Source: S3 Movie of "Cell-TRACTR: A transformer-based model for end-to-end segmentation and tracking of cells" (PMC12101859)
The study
The authors build a deep learning model that segments and tracks dividing cells in time-lapse microscopy, and compare ways of scoring such tracking. One dataset is Escherichia coli in the mother machine, a microfluidic device whose chambers hold bacteria in single file.

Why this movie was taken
It shows one test-set chamber scored with the Cell Tracking Challenge (CTC) metrics. The same chamber is repeated in columns. Left to right: raw image; ground truth (GT); model prediction (Pred); then six columns for operations needed to turn the predicted graph into the reference graph, labelled FP (delete vertex), FN (add vertex), NS (split vertex), ED (delete edge), EA (add edge), EC (alter edge semantics). Colours and numbers mark individual tracked cells; black arrows mark divisions (as stated for S1 Movie). A cell turns red in a column when that operation is applied. Strain and scale are not given. Frames are numbered 0 to 69; the interval is not stated here (5 min in S1 Movie, same test set).

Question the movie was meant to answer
Where and when do prediction and ground truth differ, and which operations does the metric count?

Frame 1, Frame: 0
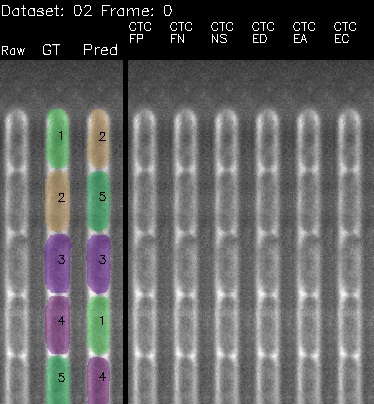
Five E. coli sit end to end in a dead-end chamber. The cell against the closed end is the mother, and it keeps the same old pole there through every division. In mother machines generally, nutrients diffuse in from a feeding channel at the open end. Each rod elongates by inserting new wall along its sides, then an FtsZ-organised septum splits it at mid-cell. Since the mother cannot move, growth pushes its descendants toward the exit, where they wash away. Single file makes lineage easy to read, but touching poles and daughters displaced by everyone's growth are what make tracking hard. The experiment asks whether the model follows these births and displacements as the reference does.

At the start, the four fully visible cells are within about 5% of each other in length and show no clear mid-cell constriction. They are probably at similar cell-cycle stages and not yet closing septa, but one frame cannot show how far each is from its last division. The fifth is cut off by the field edge, so its length cannot be judged. Bright junctions mark completed separations, where rounded poles meet and leave small gaps beside the walls. Prediction and reference both find five cells with the same boundaries. Their different identity numbers are only arbitrary labels, and no correction is flagged.

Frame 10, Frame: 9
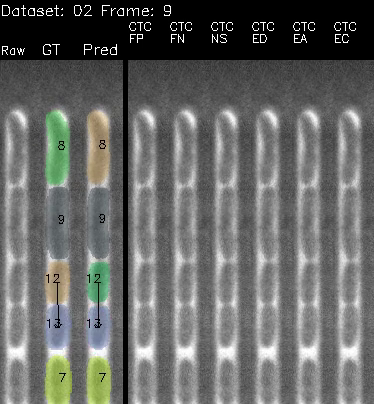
The column has gone through a burst of divisions and is now regrowing for the next. The mother's neighbour split first, at frame 2; at frame 3 the mother and the third cell both divided. All were about half as long again at frame 0 as their daughters are at birth, so the starting cells were near mid-cycle. One daughter of that first division then lengthened, narrowed at its middle, probably where the septum was closing, and split at frame 9, a cycle of seven frames (roughly 35 min if frames are 5 min apart).

The mother is back near her pre-division length but undivided, so she is probably close to splitting. She has curved between the walls since about frame 7, perhaps because the column's growth compresses her against the closed end. That growth has pushed both daughters of the third cell, and everything beyond, out of view.

The model records these four divisions in the same frames as the reference, with no correction flagged.

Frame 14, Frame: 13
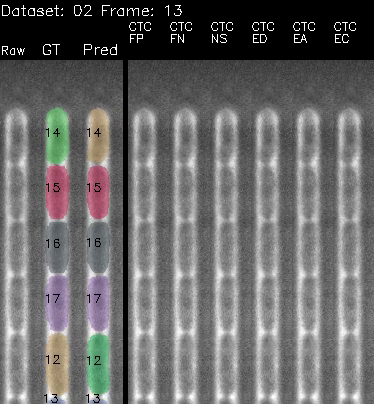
The mother and her sister from the frame-3 division have each finished another cycle, and the whole column is elongating again. The mother split at frame 10. Her sister, already pinched at mid-cell then, split one frame later, giving cycles of seven and eight frames. Such a small offset is typical of sisters, which start with similar size and contents but time septum closure slightly differently.

Cell 12, born at frame 9, has lengthened about 1.45-fold in four frames without dividing. That implies doubling in roughly seven frames, so growth and division are nearly balanced. The mother's end of the column was still tilted in the frame of her split but straight one frame later, perhaps because a new joint between two short rods relieves the bend.

Each cell adds its growth to the push on those beyond it, so cell 7 has left view and cell 13 nearly has. The model, like the reference, kept the pinched sister whole until frame 11, and no correction is flagged.

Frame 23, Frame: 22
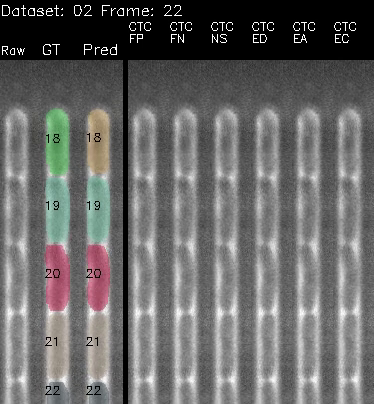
The mother's lineage has gone through another round of division, synchronous to within a frame, and is most of the way through regrowing. Mother 14, her sister 15 and their cousin 16 were all elongated but whole at frame 16, and at frame 17 each became two short daughters (18 to 23). The mother's and sister's cycles were thus seven frames, cousin 16's six. All three descend from the mother cell that split at frame 3, so their timing probably stays matched because they inherited similar sizes and growth rates, without needing any signal between them.

The mother's end cell, 18, has lengthened nearly 1.6-fold in the five frames since, matching the earlier growth rate. Cells 18 to 21 are now almost equal in length, still somewhat short of 14 at frame 16, so the next splits are probably a few frames off. Their combined growth has expelled 23 and is pushing out 22. Even through this clustered division and displacement, no correction is flagged.

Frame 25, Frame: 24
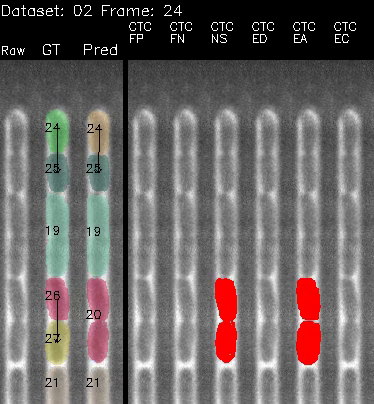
Cells 18 and 20 have reached the end of their cycle, and the first disagreement falls on 20, where closing a septum is gradual but the label must be one cell or two. The column lengthened by about a quarter in two frames, so its doubling time is still about six frames. That growth expelled 22 and is pushing out 21. Cell 18 becomes 24 and 25 in both tracks after seven frames, while its sister 19, equally long, remains whole.

Cell 20 was bent at mid-cell at frame 23, and at frame 24 that site is deeply notched. The reference calls two daughters, 26 and 27; the model draws one cell with a very thin neck. It therefore detects the constriction but probably judges division incomplete, and the image cannot show whether the cytoplasms are sealed.

The metric counts a vertex split (NS) for the merged cell, plus added edges (EA) for the missing mother-to-daughter links, which is why 20 is already marked at frame 23. In this metric, splitting a merged cell removes all of its links, so the right ones must be added back (PMC4686175).

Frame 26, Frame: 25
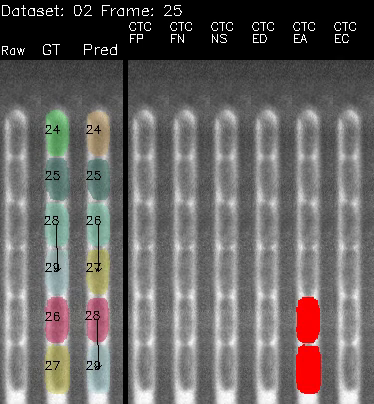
Cell 19 has split, and the division of 20 is now clear enough for model and reference to agree. Cell 19 had at most a slight one-sided indentation at mid-cell a frame ago. It now has a full junction with rounded poles, so the last, visible stage of septation takes about a frame. It trails its sister 18 by one frame, the same offset seen in the mother's sister pair earlier.

The daughters of 20 now have separate, rounded poles and lie straight. This fits a hinge forming where the bent cell was joined. The model splits them one frame late, so NS clears. EA persists on both daughters, probably because the merged cell at frame 24 left no valid links into this frame. The differing numbers are just naming order.

The remaining column grew about 12%, matching the earlier rate. Cell 21 has gone, leaving a bright gap wider than before, so it probably detached and slid out faster than growth alone would push it.

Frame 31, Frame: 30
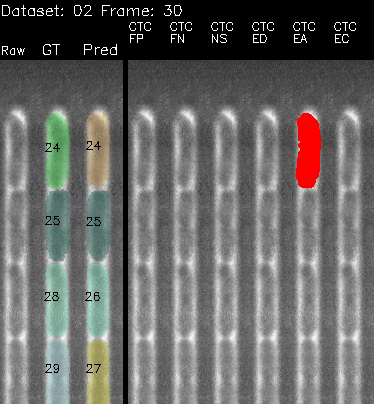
The column is in a pure growth phase. No visible cell divides, and 24, 25 and 28 each lengthen about 1.6- to 1.7-fold in five frames, a doubling time of about seven frames that fits the earlier rate. Each cell adds its own elongation to the push, so the junction beyond 28 has moved almost three times as far as the one beyond the mother. This carried 27 and then 26 out of view.

At six frames old, mother 24 is probably near division. Her outer pole now leans to one side, opening a gap beside it at the closed end, perhaps under compression from the lengthening column. Cell 29 narrows slightly partway along, possibly an early constriction.

The model agrees with the reference throughout, and EA cleared at frame 26, supporting the view that the late split of 20 was a local error. EA now marks 24 although both tracks draw it whole. As with 20 at frame 23, this probably anticipates a disputed link at her coming division.

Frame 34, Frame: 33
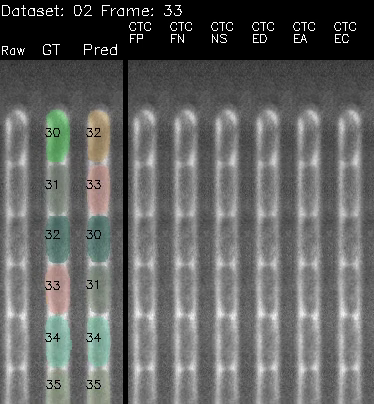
The mother and her nearest relatives have completed another division round and are elongating again. Sisters 24 and 25 split at frame 31 and their cousin 28 at frame 32, so all three took about seven frames. Cousin 28 was also born one frame later, so equal cycle lengths simply carried that offset forward.

At frame 31, 25 has a clear junction with bright corners, whereas 24 has only a faint mid-cell line, so her septum is probably less advanced or her new poles less rounded. The reference calls two daughters; the model draws one cell with a slight waist. This again counts NS at the merged cell and EA before, during and after it, confirming that the mark at frame 30 anticipated this. By frame 32 the junction is distinct and the model splits 24; by frame 33 no correction remains.

Cell 29 left before any division was visible. The bright gap beyond 35 at frame 32 suggests it detached, as 21 probably did; 35 is now being pushed out of view.

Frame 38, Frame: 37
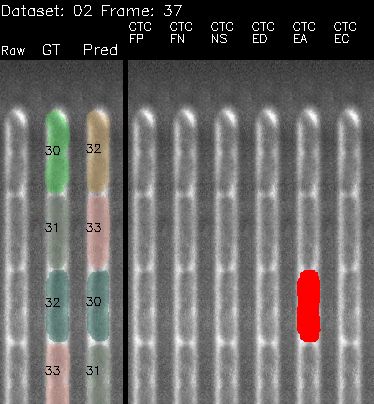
The cells nearest the closed end have spent these four frames elongating, and the mother and cell 32 now seem to be starting to divide. No visible cell has split since frame 33. The first three cells have lengthened about 1.5-fold together, the same doubling time of six to seven frames as before, and that growth has pushed out 35 and then 34.

Mother 30, six frames old, has a waist near mid-cell in the reference outline, with a faint pale band there in the raw image, probably the closing septum. Both tracks still count one cell, although the model draws her sides smoother. As she lengthened, the gap beside her leaning outer pole reopened, as it did late in her last cycle. That recurrence fits compression against the closed end, but a rod narrower than its chamber could also tilt without being squeezed.

Cell 32 shows only a slight one-sided indentation. EA now marks it although both tracks draw it whole, so, as with 20 and 24, a disputed division probably follows in the next frame.

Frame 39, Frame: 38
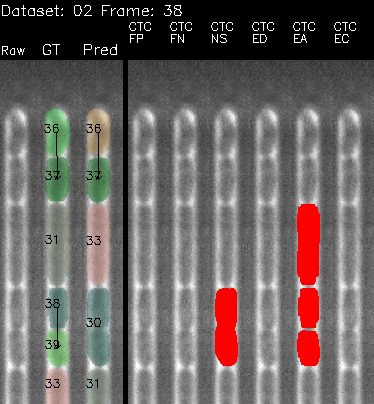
The mother has completed division while cell 32 is still closing its septum, and this difference in stage probably decides what the model detects. Mother 30's pale waist from a frame ago is now a bright junction between rounded poles, and both tracks call daughters 36 and 37 after seven frames. Her outer pole still leans, with a smaller gap beside it. The gap also remained in the frame of her split at frame 10, and she straightened only one frame later, so this frame cannot yet show whether a new joint relieves the bend.

Cell 32's mid-cell notch is shallower and its junction fainter. The reference checks after seven frames; the model keeps one waisted cell, so NS and EA repeat the pattern seen with 20 and 24.

Cell 31 grew about 10%, matching the earlier rate, and is now nearly as long as the mother was just before splitting. It shows no clear septum, yet EA marks it, so another disputed division probably follows.

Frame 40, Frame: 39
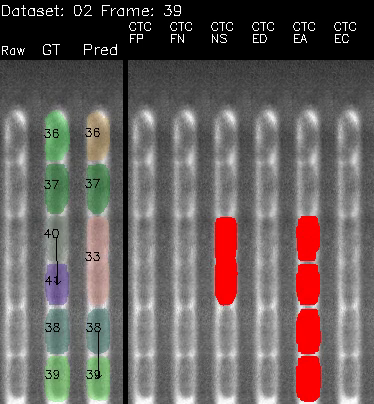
Cell 31 has reached division one frame after her sister, mother 30, the same sister offset as in earlier rounds, but her septum is still hard to see. The reference calls daughters 40 and 41 after eight frames. In the raw image mid-cell is only faintly paler and barely indented, so the model keeps one rod with a slight waist, and NS and EA mark it. This bears out the disputed division expected from her EA mark at frame 38.

Cell 32's division is now unmistakable: 38 and 39 meet at a distinct bright junction, and the model splits them one frame late. EA lingers on both, as it did on 20's daughters.

The visible column lengthened about 11%, pushing 33 out. The mother's outer pole still leans with a gap beside it one frame after her split, when she had already straightened after her splits at frames 10 and 31. This weakens my idea that a new joint reliably relieves the bend.

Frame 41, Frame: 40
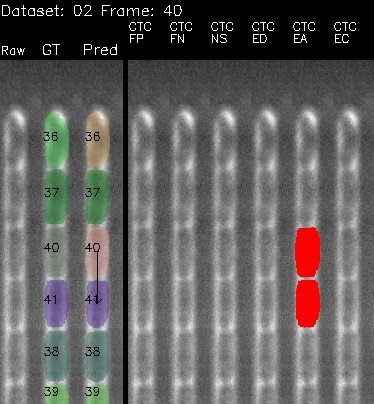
Cell 31's septum has now become a clear boundary, which completes this division round, so every cell in view is newly divided and elongating. The faint mid-cell paleness of a frame ago is now a bright junction with pale corners between 40 and 41. Their new poles are probably rounding apart as the shared wall is cut, and this is what makes the division detectable. The model splits them one frame after the reference, so NS clears while EA stays on both daughters and drops from 38 and 39. As with 20, 24 and 32, the disagreement is over when septation counts as finished, not over which cells are related.

All five cells fully in view lengthened by roughly 8–14%, about 11% for the column, which still fits a doubling time of six to seven frames. Their growth adds up along the chamber, pushing 39 partly out of view. The mother's outer pole still leans while she is short, further weakening the joint-relief idea.

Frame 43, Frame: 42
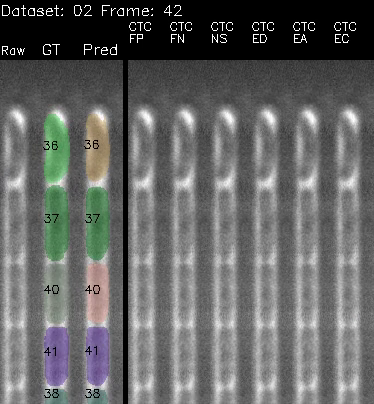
The column is in a pure growth phase again: every remaining cell elongates and none divides. The four cells nearest the closed end lengthen together by about a quarter in two frames, which keeps the doubling time at six to seven frames. Cell 37 gains most, roughly a third, and cell 40 least, about a fifth. Two frames are too few to tell a real growth difference from uncertainty in placing the junctions. The junction beyond 41 moves nearly four times as far as the one beyond the mother, because each cell's growth is added to the next. This has expelled 39 and almost all of 38.

Mother 36 now bows between the walls, with her outer pole still leaning and a bright gap on her concave side. Buckling under compression is plausible, but she may simply be narrower than the chamber.

EA cleared at frame 41 and no correction remains, so the late split of 31 was again a local timing disagreement.

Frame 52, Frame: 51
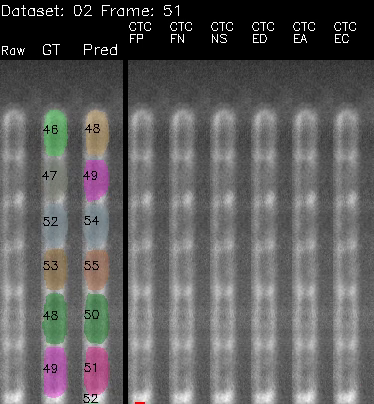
The mother's lineage has passed through two more division rounds on shortened cycles. Mother 36 and her sister 37 both split at frame 44 after six frames. Mother 42, 44 and 45 then divided at frame 49 after only five, and 43 at frame 50 after six. The inner four cells lengthened almost 1.6-fold between frames 44 and 48, a doubling time of about six frames, so growth was at most slightly faster. Smaller division size probably explains more of the shortening: 42 split about 15% shorter than 36 had.

The mother's lean ended at the frame-44 split, and mother 42 stayed straight while elongating, so lengthening alone does not make her lean. The image has softened since about frame 39, so fine tilts and faint septa are now harder to see.

Tracking matched all four inner lineages. The new errors sit at the exit. Cell 40, long, seven frames old and cut off by the field edge, has only a faint pale band near its middle at frame 46; the model splits it there and the reference does not. The metric deletes the extra cell (FP) and turns the parent link into a same-cell link (EC, frames 45-46). It then adds the link (EA, frames 47-48) to 40's last sliver, which the model missed (FN), and now deletes a sliver only the model drew (FP).

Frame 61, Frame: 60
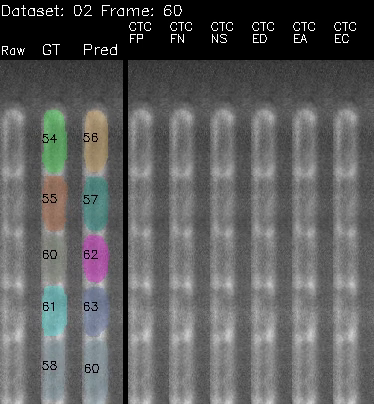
The column has completed another division round with looser timing, and cell 47 is the main laggard. Mother 46 and cell 53 both split at frame 56 (seven and six frames), and 52 followed at frame 57 after seven. Cell 47, born with the mother, was still whole at frame 58 and split apparently at frame 59, after ten frames. Her growth was not stalled: she roughly doubled in seven frames. She began about 10% shorter than her sister and ended at least as long as 52 before splitting, so she probably needed extra time to reach division size, plus some delay in septation.

The inner cells kept their doubling time of six to seven frames, and their growth expelled 48, 49, 56, 57 and 59.

At frame 58 the model gave 47 a deep waist but kept her whole, as did the reference. No correction appears in the frames shown, so a visible constriction does not always cause disagreement.

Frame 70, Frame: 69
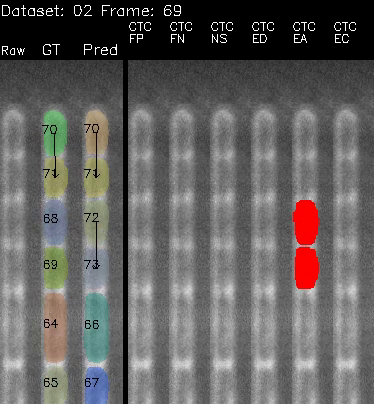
The column completes one more division round at unchanged growth, and the movie ends with the next under way. Mother 54 split at frame 62, her sister 55 at 63 and cell 60 at 64, after six, seven and five frames. Cell 60 came from laggard 47 and was long at birth; it grew at the usual rate and divided near its neighbours' length. A ten-frame cycle from a short newborn, then a five-frame cycle from a long one, fits division set more by size than by elapsed time.

Mother 62 and sister 63 together lengthened about 1.5-fold in four frames, again doubling in six to seven. Cell 63 split at frame 68 and the mother at 69, once more one frame apart, but this time the sister went first. At six frames old, 64 has about doubled without dividing, so it is probably close.

The model missed 63's split by one frame, drawing a deep one-sided notch in an image where the septum is very faint. EA marked 63 at frame 67, NS appeared at 68 and then cleared, leaving EA on 68 and 69. The mother's split matches. Among inner cells, disagreement again concerns when septation counts as finished.

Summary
This single-file E. coli column turns steady growth into repeated divisions. The mother keeps her place at the closed end, while every cell's elongation adds to the push that expels descendants at the exit. The column's length doubled about every 6.4 frames (roughly 32 min if frames are 5 min apart), with no sign of slowing. The mother divided eleven times: at frames 3, 10, 17, 24, 31, 38, 44, 49, 56, 62 and 69, so about 6.6 frames per cycle. Relatives divided in clusters, often a frame apart, probably from inherited size and growth rate rather than signalling. Division timing varied more than growth: cycles of five to six frames ended at frames 44–50, while cell 47 took ten (to frame 59) and its daughter 60 five (to 64). Septation became visible gradually, from notch or pale band to bright junction between rounded poles, usually within about one frame.

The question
The movie answers this clearly for the inner cells and partly for the exit. Prediction and reference usually agree. Inner disagreements fall at septation: the model kept one cell where the reference called two for 20 (frame 24), 24 (31), 32 (38), 31 (39) and 63 (68), each corrected one frame later. The metric counts NS on the merged cell and EA for its missing links, marking the parent before and the daughters after (frames 23–25, 30–32, 37–40, 67–69). One late septum therefore costs one split and several added links, as the metric's rules require (PMC4686175). At the exit, the model split cut-off cell 40 at a faint mid-cell band (frame 46), giving FP and EC (45–46); a missed sliver of 40 gave FN and EA (47–48), and an extra sliver gave FP (51). ED never appears. The images cannot show which call matches true cytoplasmic separation, and they soften from about frame 39, which makes later septa fainter.

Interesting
1. Size may set division more than elapsed time. In 28 complete cycles, length at division varied by about 7% and cycle time by about 15%, and shorter newborns took longer. Confidence is moderate: birth lengths span a narrow range, and junction placement error alone makes added length seem to fall with birth length, so this cannot separate a fixed division size from the fixed added size usually reported for E. coli under ideal conditions (PMC11137094). Plot birth length, added length and cycle time across many chambers, with FtsZ and DNA-replication markers.

2. The mother often divided before her newborn sister: six of ten pairs, one reversed and three ties. In the S1 chamber, by the model's calls, she led in eleven of twenty pairs, trailed in five and tied in four. Another mother-machine study found old-pole daughters slower than their sisters (PMC6792439), so this lead is unexpected. She looks a few percent longer at birth, but that difference disappears within the uncertainty of where her outer pole ends. Confidence is low to moderate. Compare birth lengths and order with a membrane dye, including pairs away from the closed end.

3. The mother's outer pole leaned around frames 7–10, 28–31 and 34–43. She straightened within a frame of splitting at frames 10, 31 and 44, but not at 38, and did not visibly lean again in the softer later images. In the S1 chamber cells tilt all along the column, so a rod narrower than its chamber explains the tilt at least as well as compression at the closed end. Confidence in the cause is low. Vary chamber width and length while measuring cell width.

